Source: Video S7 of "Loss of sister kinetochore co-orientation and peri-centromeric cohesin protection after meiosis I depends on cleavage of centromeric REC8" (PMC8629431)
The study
The authors move spindle-chromosome complexes between mouse oocytes and cut the cohesin subunit REC8 with engineered proteases, to ask what controls kinetochore orientation and cohesin protection in meiosis.

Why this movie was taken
Spindle-chromosome complexes from donor oocytes with TEV-cleavable REC8 were fused into wild-type meiosis I oocytes (B6D2F1). Donors had expressed CCTEV, a TEV protease targeted to centromeres by a CENP-C sequence, or CCTEVC151A, its catalytically dead control. Four panels, left to right: RTML-CCTEVC151A, RTML-CCTEV, RT-CCTEVC151A, RT-CCTEV. RTML (Rec8-Tev Mlh1-/-) donors supply univalents (unpaired homologs); RT (Rec8-Tev Mlh1+/+) donors supply bivalents. Labels in the opening frames mark the donor and wild-type sets. Magenta: H2B-mCherry, chromosomes. Green: CENPB-eGFP, kinetochores/centromeres; the host's paternal chromosome 1 carries an especially bright green spot, which identifies the wild-type set. Live confocal imaging; the methods give 26 sections 2 µm apart, every 15 min. No clock or scale bar is visible in the frames supplied.

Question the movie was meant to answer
How do transferred univalents or bivalents behave in a wild-type meiosis I oocyte, with or without prior cleavage of centromeric REC8?

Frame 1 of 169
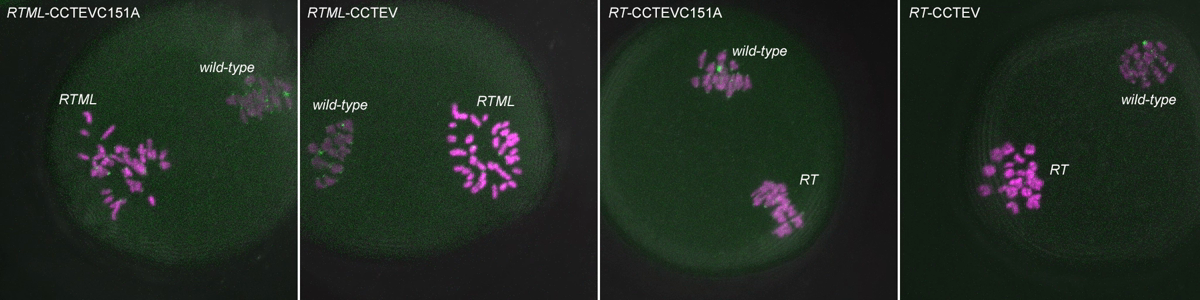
Each hybrid oocyte holds two chromosome sets in one cytoplasm, so donor and wild-type chromosomes meet the same cell-cycle regulators, presumably on separate spindles (not labelled here). Normally in meiosis I, crossovers plus REC8 cohesin along the arms join homologs into bivalents. Sister kinetochores act as a unit facing one pole, and the bivalent comes under tension when homologs are pulled to opposite poles. Separase then cleaves arm REC8, while SGO2-PP2A protects centromeric REC8 until meiosis II. Donors lacking MLH1 make few crossovers and supply mainly univalents, whose only route to bipolar tension is for sister kinetochores to face opposite poles. CCTEV tests whether centromeric REC8 keeps sisters facing the same way, and what happens to its protection once it has been cut.

No set has begun anaphase. Both RTML sets are scattered as many separate short rods, as expected for unpaired homologs without a stable plate. RT-CCTEVC151A bivalents lie side by side in a band, suggesting alignment. RT-CCTEV chromosomes form a compact cluster of stubby bodies, possibly a plate seen end-on, so altered shape cannot yet be credited to cleavage. CENPB marks the paternal chromosome 1 centromere in the wild-type sets; most donor centromeres are too faint to reveal sister orientation.

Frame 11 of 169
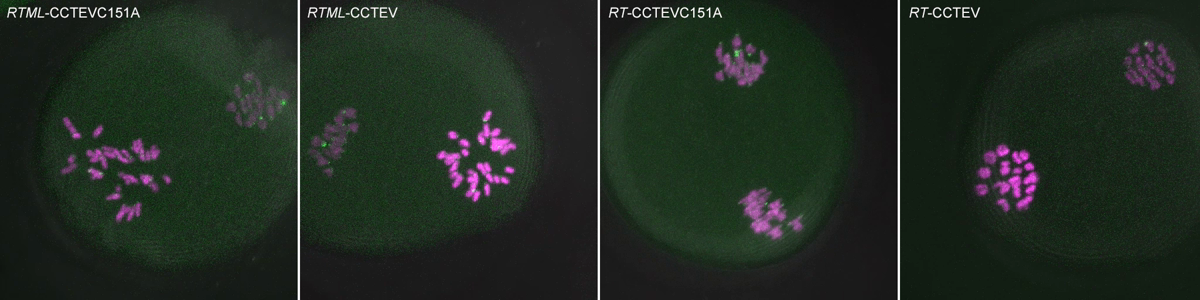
All eight sets remain in meiosis I before anaphase, with their chromosomes still being repositioned and no set dividing into two groups. In RT-CCTEVC151A, one bivalent comes to lie apart from the band, and by the end the band itself is looser. Because the protease is dead, this cannot be credited to REC8 cleavage; the bivalent probably has a temporary attachment error of the kind Aurora B/C would correct, although spindle tilt could contribute. Faint CENPB tips on some of these bivalents point outward, as expected if homologous centromeres are pulled apart while arm cohesin resists.

RT-CCTEV chromosomes stay as a rounded cluster of discrete bodies, so prior cleavage has not visibly dispersed the set. Both RTML sets shuffle without forming a tight plate, including the active CCTEV set, whose open ring becomes a more irregular cluster. Its univalents therefore show no stable biorientation yet. Some wild-type sets also change outline while remaining together, consistent with spindle rotation.

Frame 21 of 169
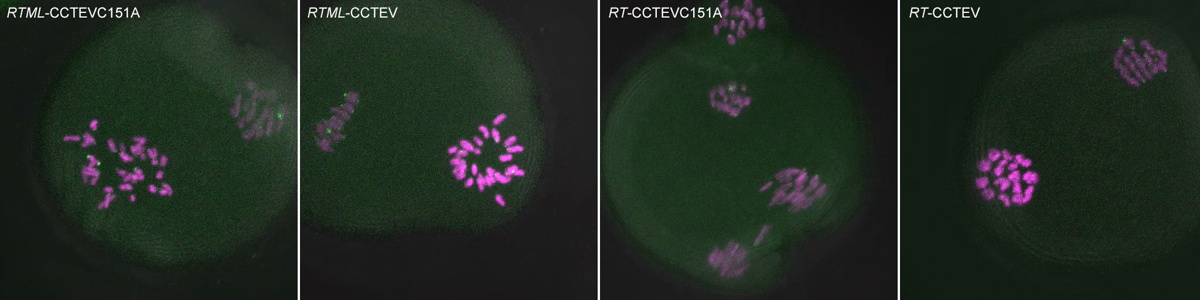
The RT-CCTEVC151A oocyte has entered anaphase I, and both its sets divide within the same short window. The wild-type and donor sets each resolve into two groups, and the cortex bulges and indents beside both, so two polar bodies are probably forming. Such synchrony fits one APC/C-driven wave of separase activity through the shared cytoplasm. It also suggests that REC8 carrying TEV sites remains cleavable by separase along the arms. The donor chromosomes are stretched along the division axis, as if arms trail behind centromeres, and one rod lags between the groups, probably a late-moving dyad.

The earlier attachment-error reading of the outlying bivalent now looks doubtful: its CENPB tips pointed along the eventual division axis, so it was probably bioriented at the plate's edge.

The other oocytes have not divided. RTML-CCTEV univalents close into a ring, then loosen; RTML-CCTEVC151A univalents stay scattered. Because undivided RT-CCTEV also lags, this delay cannot yet be assigned to checkpoint signalling from univalents.

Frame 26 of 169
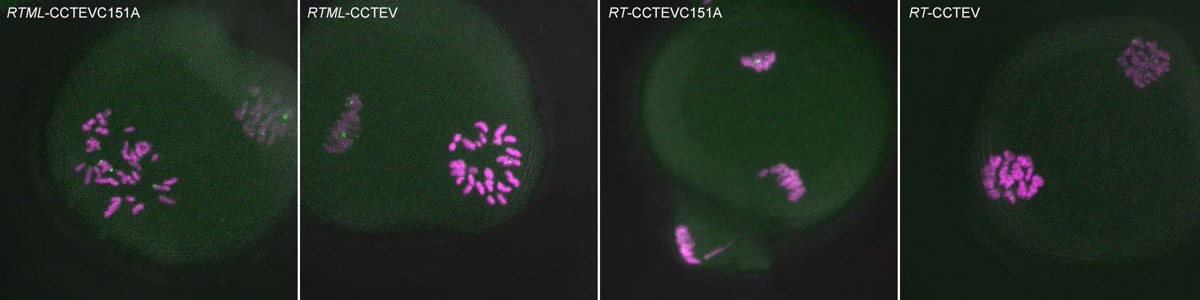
The RT-CCTEVC151A oocyte completes meiosis I by late anaphase and cytokinesis. Within a single imaging step, the donor's outer chromosome group ends up in a protruding polar body, while its sister group stays in the oocyte. Both groups compact into short plates, and the retained wild-type set also condenses, its partner having moved almost out of view. The lagging rod is now in the polar body, with a faint CENPB tip facing the poleward mass and its arms trailing. This supports a late but correctly directed dyad, probably delayed by slow arm resolution or weak attachment.

RTML-CCTEV univalents regain a more even ring, and the outlying one has joined it. They may be gathering around the equator of a spindle seen end-on, as sister biorientation would allow, but sister centromeres are not resolved. RTML-CCTEVC151A univalents rearrange without forming such an order. RT-CCTEV remains undivided, although its wild-type set becomes rounder, probably by spindle rotation.

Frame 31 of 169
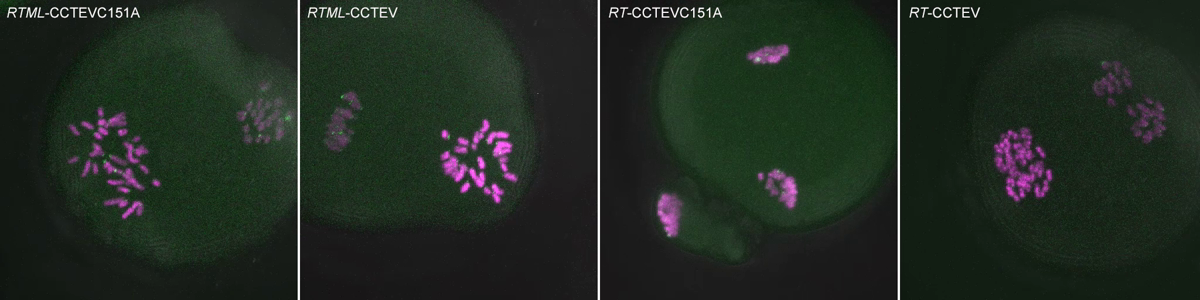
The RT-CCTEV oocyte has now entered anaphase I. Its wild-type set has split into two groups with a clear gap, while the donor set has elongated into two touching lobes of small bodies, so it is probably dividing in the same wave, perhaps seen obliquely. Arm cohesion apparently held these bivalents until separase acted, despite earlier centromeric cleavage. Whether sisters remain paired is not resolvable.

Both bivalent-carrying oocytes have now divided, whereas both RTML oocytes, including their wild-type sets, have not. This fits univalents prolonging checkpoint signalling that restrains APC/C throughout the shared cytoplasm, though one oocyte per condition proves little. RTML-CCTEV univalents lose their ring again, several moving into its centre, which weakens the reading of stable sister biorientation. RTML-CCTEVC151A univalents keep shuffling.

In RT-CCTEVC151A, the late dyad is no longer separate and has probably joined the polar-body mass, while the retained donor dyads open around a gap, perhaps as a meiosis II spindle begins to form.

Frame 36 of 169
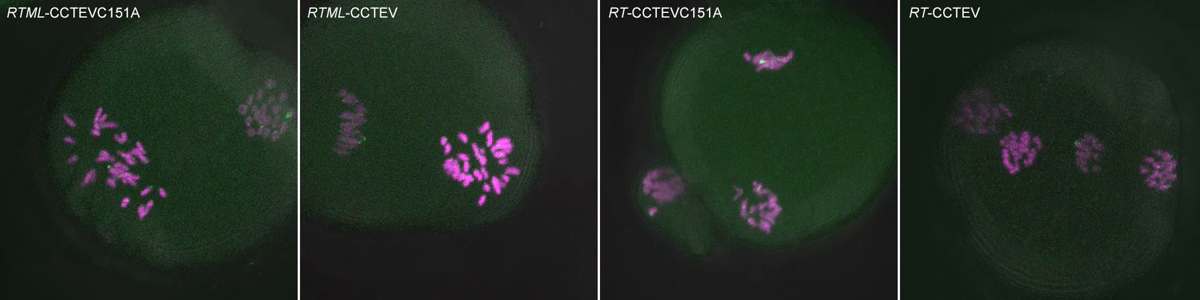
The RT-CCTEV oocyte moves further through anaphase I: both sets are now clearly halved, with four chromosome groups across the oocyte. The two left-hand groups are most likely the donor halves, and the CENPB-marked group and its neighbour the wild-type halves. This supports the earlier reading that the donor set was dividing. Each group stays together as small bodies without obvious stragglers, but dyads cannot be told from single chromatids.

In RT-CCTEVC151A, the retained donor dyads loosen into separate chromosomes. One is V-shaped, its arms open but joined at one end, as expected if arm REC8 is gone while centromeric REC8 is protected. A small body with a CENPB tip lies apart in the polar body, so the late dyad may not have merged lastingly.

Both RTML oocytes remain undivided. Their univalents still rearrange without a stable plate, while the wild-type bivalents beside RTML-CCTEV univalents align in a plate yet do not separate, consistent with a shared checkpoint delay.

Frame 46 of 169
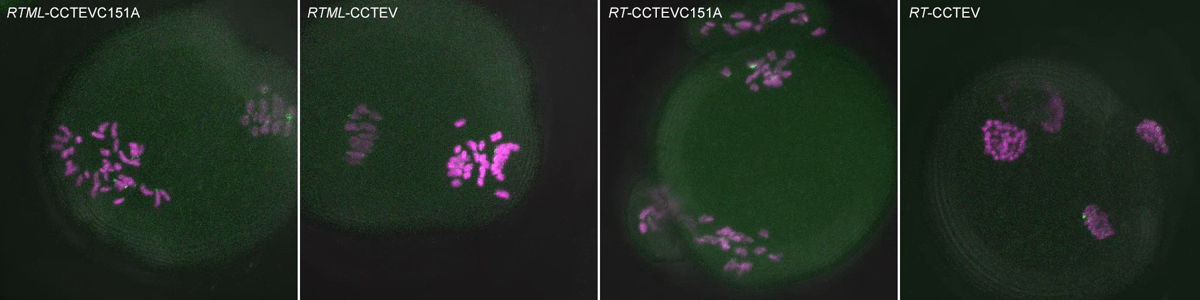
In RT-CCTEVC151A, both genomes move from compact anaphase masses into what is probably prometaphase II. The retained donor dyads first open into a ring, then spread into an irregular band. The retained wild-type plate also loosens into separate chromosomes, and its polar-body partners, now back in view, are dispersed too. All stay condensed, as expected when oocytes pass between divisions without interphase. Dyads spreading without falling into single chromatids would fit protected centromeric REC8, but sister pairing is not resolved in most bodies.

RT-CCTEV progresses further through anaphase I: the CENPB-marked wild-type group moves well away from its partner. One donor half remains a tight cluster of small bodies while the other becomes a faint arc, probably partly out of focus. Neither scatters yet, so the effect of earlier centromeric cleavage on sister pairing remains untested.

Both RTML oocytes are still undivided. RTML-CCTEV univalents gather into uneven clumps, but without matching wild-type separation I would not call this anaphase.

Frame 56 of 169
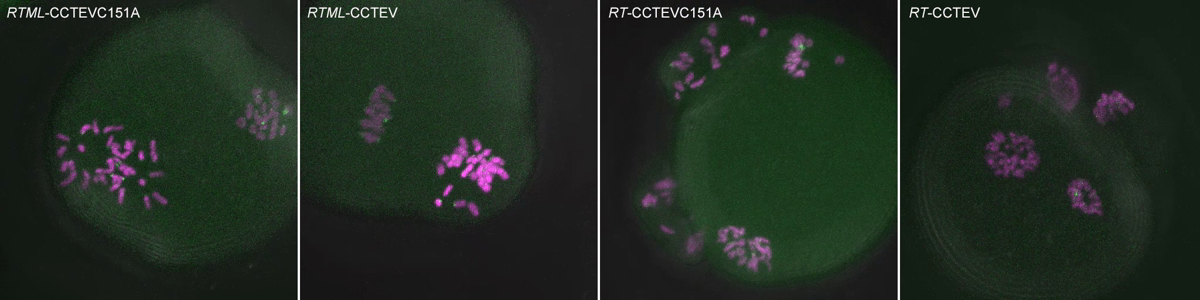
The RT-CCTEV oocyte completes meiosis I by cytokinesis, with a cleft forming beside the outer groups. One donor half and one wild-type half now lie outside the oocyte, probably in polar bodies, while their partners, including the CENPB-marked wild-type half, stay inside. The retained donor chromosomes open into a rosette of small bodies, as if entering meiosis II. Spindle forces now test their centromeric cohesion, but sister pairing is not resolved. One faint body between the donor groups may have lagged.

In RT-CCTEVC151A, retained donor dyads gather from an irregular band into a compact cluster, consistent with meiosis II congression. The retained wild-type set also tightens, leaving one body outside.

Both RTML oocytes remain undivided. RTML-CCTEV univalents pull back together, supporting the decision not to call anaphase, but several stray from the mass; two CENPB tips face each other, and whether they are sisters is unclear. A neighbouring wild-type bivalent leaves its plate and returns, so arrest continues. RTML-CCTEVC151A univalents keep shuffling.

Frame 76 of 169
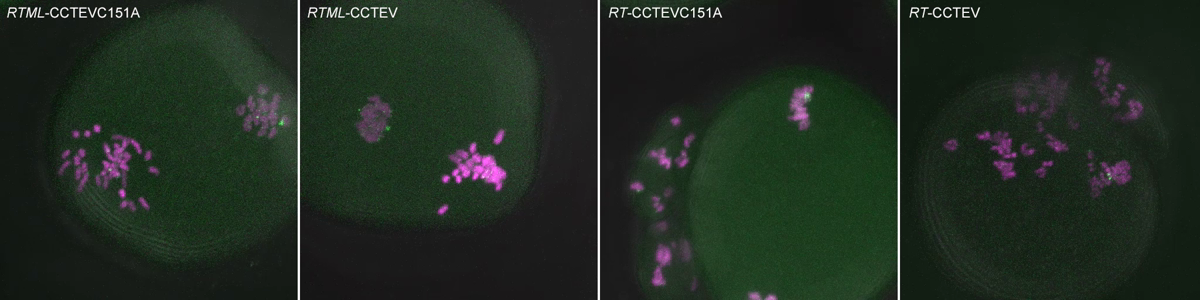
The RT-CCTEV oocyte moves from compact anaphase groups into what is probably prometaphase II, and its two retained sets begin to behave differently. Both first spread, but the CENPB-marked wild-type set regathers, whereas the donor rosette breaks open into loose clumps with one body well apart. Lost centromeric cohesion could explain this, because separated sisters cannot hold bipolar tension. The two sets share a cytoplasm but probably not a spindle, however, so slower spindle assembly around the transferred set would look the same. Nor does scattering alone prove single chromatids: RT-CCTEVC151A donor dyads also spread before congressing. Lasting failure to regather would be more telling.

In RT-CCTEVC151A, the wild-type set gathers its outlier and tightens into a narrow plate, probably metaphase II. Its retained donor dyads stay clustered until drifting out of view; polar-body chromosomes remain dispersed.

Both RTML oocytes remain undivided, reinforcing the delay. RTML-CCTEV univalents spread, then pull back into a mass with outliers, so still without stable biorientation, while their wild-type plate becomes rounder, consistent with spindle rotation.

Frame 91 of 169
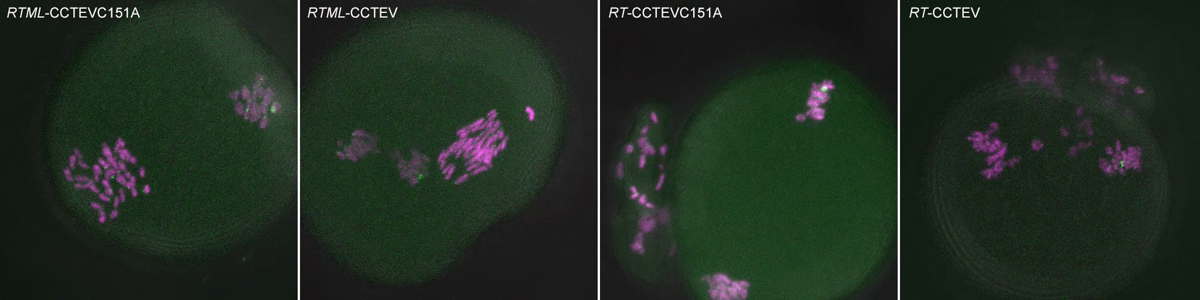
The RTML-CCTEV oocyte finally enters anaphase I, with both sets starting within one imaging step. The wild-type bivalents split into two separated groups, while the donor univalents, first packed into a tight band, stretch into many slender rods parallel to what is probably the spindle axis. The rods are probably sister chromatids pulled apart by opposite poles, arms trailing, as separase cleaves their remaining arm REC8. The band supports this: co-oriented univalents forced past the checkpoint segregate without a plate, whereas CCTEV splits sister kinetochores and lets most univalents congress (PMC3898714). My repeated reading of no stable biorientation therefore fails for this later stage, although one outlier never joined. Biorientation may have silenced the checkpoint, but losing cohesin near kinetochores also seems to weaken checkpoint signalling itself (PMC3898714), and the frames cannot separate the two.

RTML-CCTEVC151A univalents draw closer but form no plate, and their oocyte stays undivided, as expected if intact centromeric REC8 hinders sister biorientation.

RT-CCTEV donor chromosomes partly regather, weakening scattering as evidence for lost cohesion, though several bodies remain apart. In RT-CCTEVC151A, the retained donor set returns to view still clustered, and the wild-type plate persists, consistent with metaphase II arrest.

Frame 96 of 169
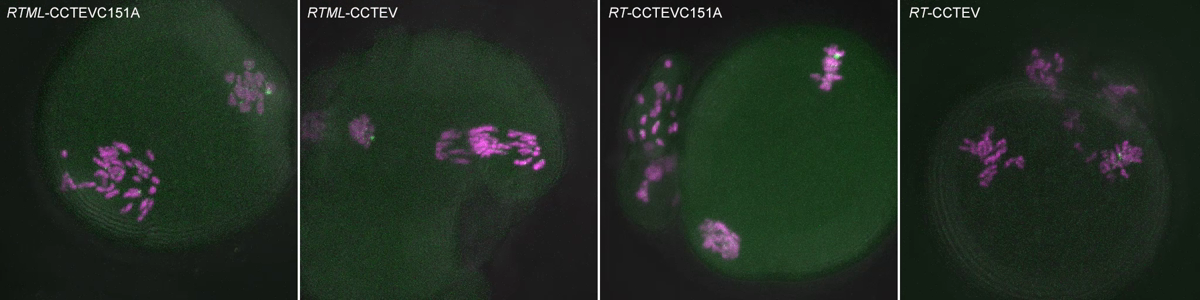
The RTML-CCTEV oocyte moves deeper into anaphase I and begins cytokinesis, all within one imaging step. Its donor rods now form two separating groups, still lying along the division axis, with a dense mass left between them. A deep cleft cuts in beside them, and the outer group enters a cortical bulge. This supports poleward movement of sister chromatids, but the central mass shows that separation is uneven. It probably contains laggards: late-resolving sisters, merotelic chromatids or univalents that never bioriented. The former outlier has probably joined the outer group. The wild-type halves move farther apart without visible laggards, so separase is active and the problem is probably intrinsic to the donor chromosomes.

RTML-CCTEVC151A univalents rearrange around an open centre with a few strays, still undivided. In RT-CCTEV, a stray donor body moves next to its cluster, further weakening scattering as evidence for lost cohesion. RT-CCTEVC151A keeps its wild-type plate, but one body still projects from it, so my earlier claim of full alignment was too strong.

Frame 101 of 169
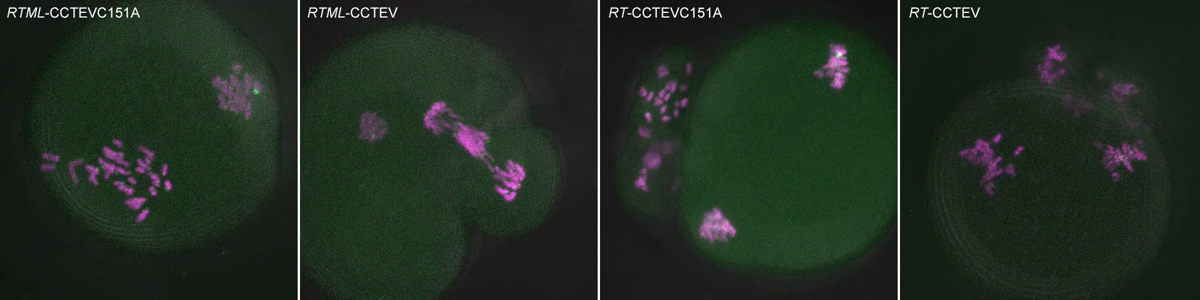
The RTML-CCTEV oocyte reaches late anaphase I within one imaging step, and its donor chromosomes now clearly fail to separate cleanly. Two groups have compacted near opposite poles, the outer one deep in the polar-body bulge, but the central mass remains, drawn out along the spindle axis and joined to both groups by thin chromatin strands. The strands suggest that some chromatids are being pulled while still linked, by uncut arm REC8 or DNA entanglement. Merotelic chromatids pulled from both poles could also hold material at the midzone. So the mass is more than slow-moving laggards, and sister separation is probably only partial. The retained wild-type group stays compact; its partner has left view.

RTML-CCTEVC151A univalents spread farther and remain undivided. Two short parallel rods lie apart at the cluster's edge, perhaps the paired sister chromatids of one univalent, beside a curved body.

RT-CCTEV donor chromosomes still include strays, while the wild-type set beside them stays gathered. RT-CCTEVC151A's donor set compacts, and its wild-type set still has a projecting body, with no second division.

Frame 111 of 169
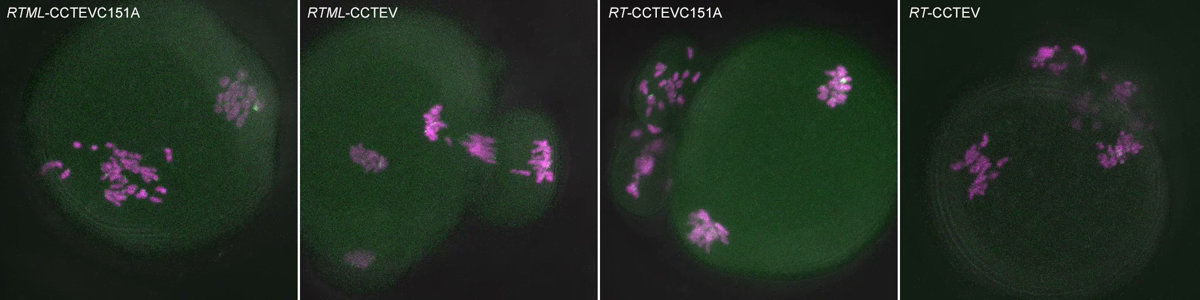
The RTML-CCTEV oocyte completes much of its poleward separation over two imaging steps, as the donor chromosomes resolve into two polar groups and a stranded central mass. The linking strands first thin, then disappear, so persistent DNA entanglement is less likely. A rod near the outer group has a CENPB tip leading and its arm trailing, as a late chromatid pulled poleward would. The mass stays near the polar-body neck, with faint CENPB spots along its outer-facing edge. It probably holds merotelic chromatids or unresolved univalents under balanced pull. The second wild-type group returns to view, compact and well separated.

RTML-CCTEVC151A univalents spread into arcs, then gather with strays, still undivided. RT-CCTEV donor chromosomes recover most strays and form an elongated band with about as much H2B signal as the rosette had before it scattered, so for most of the set scattering is not a lasting congression failure. A few faint bodies near the polar bodies cannot be assigned to either donor half. RT-CCTEVC151A's wild-type plate becomes rounder, probably by spindle rotation, without a second division.

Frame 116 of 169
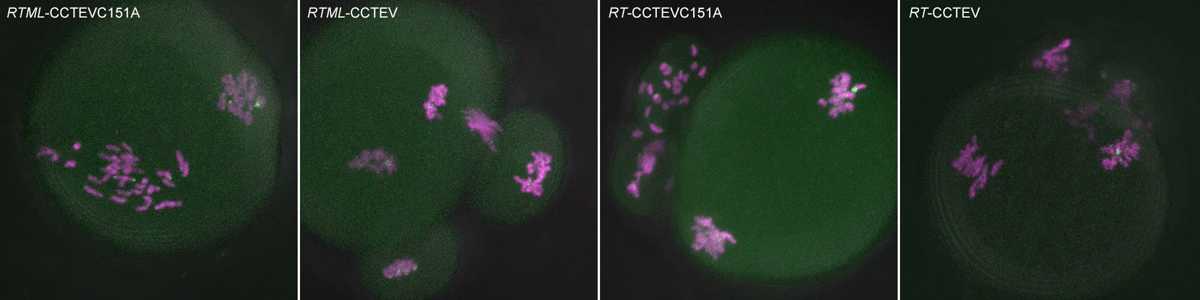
The RTML-CCTEV oocyte advances through cytokinesis at both spindles within one imaging step. A rounded second polar body now encloses the outer wild-type group, so the wild-type bivalents have segregated cleanly in the same cytoplasm. On the donor side, the trailing rod and the small body near the inner group are no longer separate and have probably joined their polar groups, supporting late but successful poleward movement. The central mass stays at the polar-body neck and now shows CENPB spots at both ends, on a tapered tip toward the polar body and on the edge facing the oocyte. Some of its centromeres are thus probably pulled each way, which fits balanced or merotelic attachment. The outer group bends into an arc, perhaps as anaphase spindle forces relax.

RTML-CCTEVC151A univalents spread into more distinct rods without forming a plate, and their wild-type set remains whole, so the delay persists. In RT-CCTEVC151A, the CENPB-bright chromosome keeps its centromere at the edge of the wild-type plate while its arm points outward, so it is probably a dyad only slightly off the equator; a small body on the plate's other side lies clear of it. RT-CCTEV donor chromosomes remain gathered, with one body slightly apart.

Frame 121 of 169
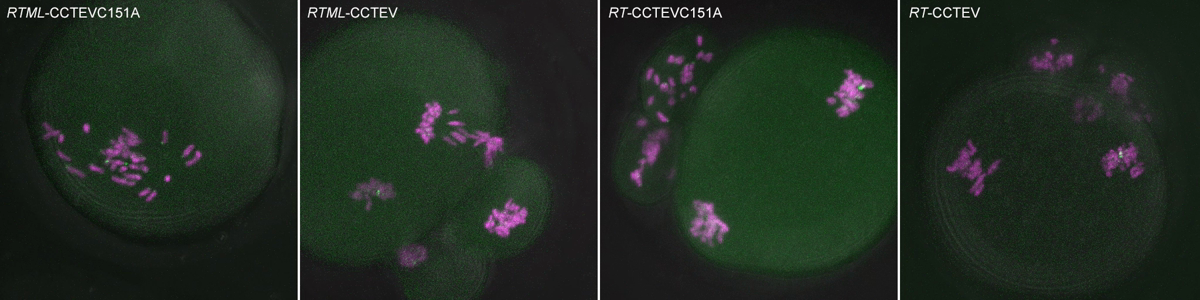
The RTML-CCTEV oocyte now partly resolves its stranded donor mass, within one imaging step. Several separate slender rods lie in a file between the inner group and what remains of the mass. They are probably chromatids freed from balanced, merotelic pull or late separations, now drawn toward the oocyte pole, so the mass was not permanently locked. This fits the CENPB spots seen on its oocyte-facing edge one step earlier. The remainder sits at the oocyte side of the polar-body neck, with its other end tapering toward the polar body, so where it will go is open. The outer donor group closes from an arc into a rosette in its polar body. The retained wild-type group opens slightly, showing its CENPB spot, perhaps as meiosis II begins.

RTML-CCTEVC151A univalents regroup with strays, including a parallel pair that may be sisters, and show no division; their wild-type set has left view, so its state is unknown. In RT-CCTEVC151A, the CENPB-bright centromere stays at the plate's edge, and the small body on the other side still lies apart. RT-CCTEV changes little.

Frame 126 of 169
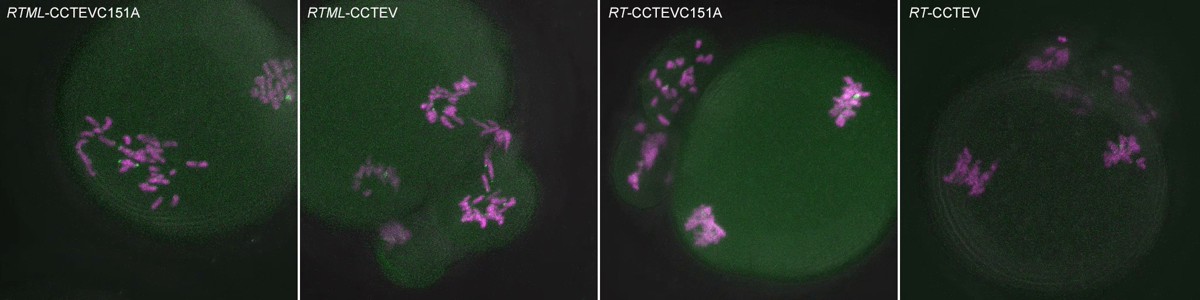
The RTML-CCTEV oocyte now releases chromatids from its stranded donor mass toward the polar body as well, within one imaging step. A file of slender rods lies between the mass and the outer group, with CENPB spots mostly at their polar-body-facing ends, as if centromeres lead and arms trail. The mass was thus probably held by opposing pulls and is resolving toward both poles. The earlier oocyte-side rods have mostly reached the inner group. Both donor groups loosen, and the retained wild-type group opens into an arc, probably as compact anaphase masses give way to prometaphase II.

In RTML-CCTEVC151A, the wild-type set returns to view as one undivided array of bivalents, confirming that arrest continues; its univalents still scatter, some strung in an arc. In RT-CCTEVC151A, the small body beside the wild-type plate is no longer separate and the plate narrows, consistent with late congression, while the CENPB-bright centromere keeps its place near the edge. RT-CCTEV shows no second division.

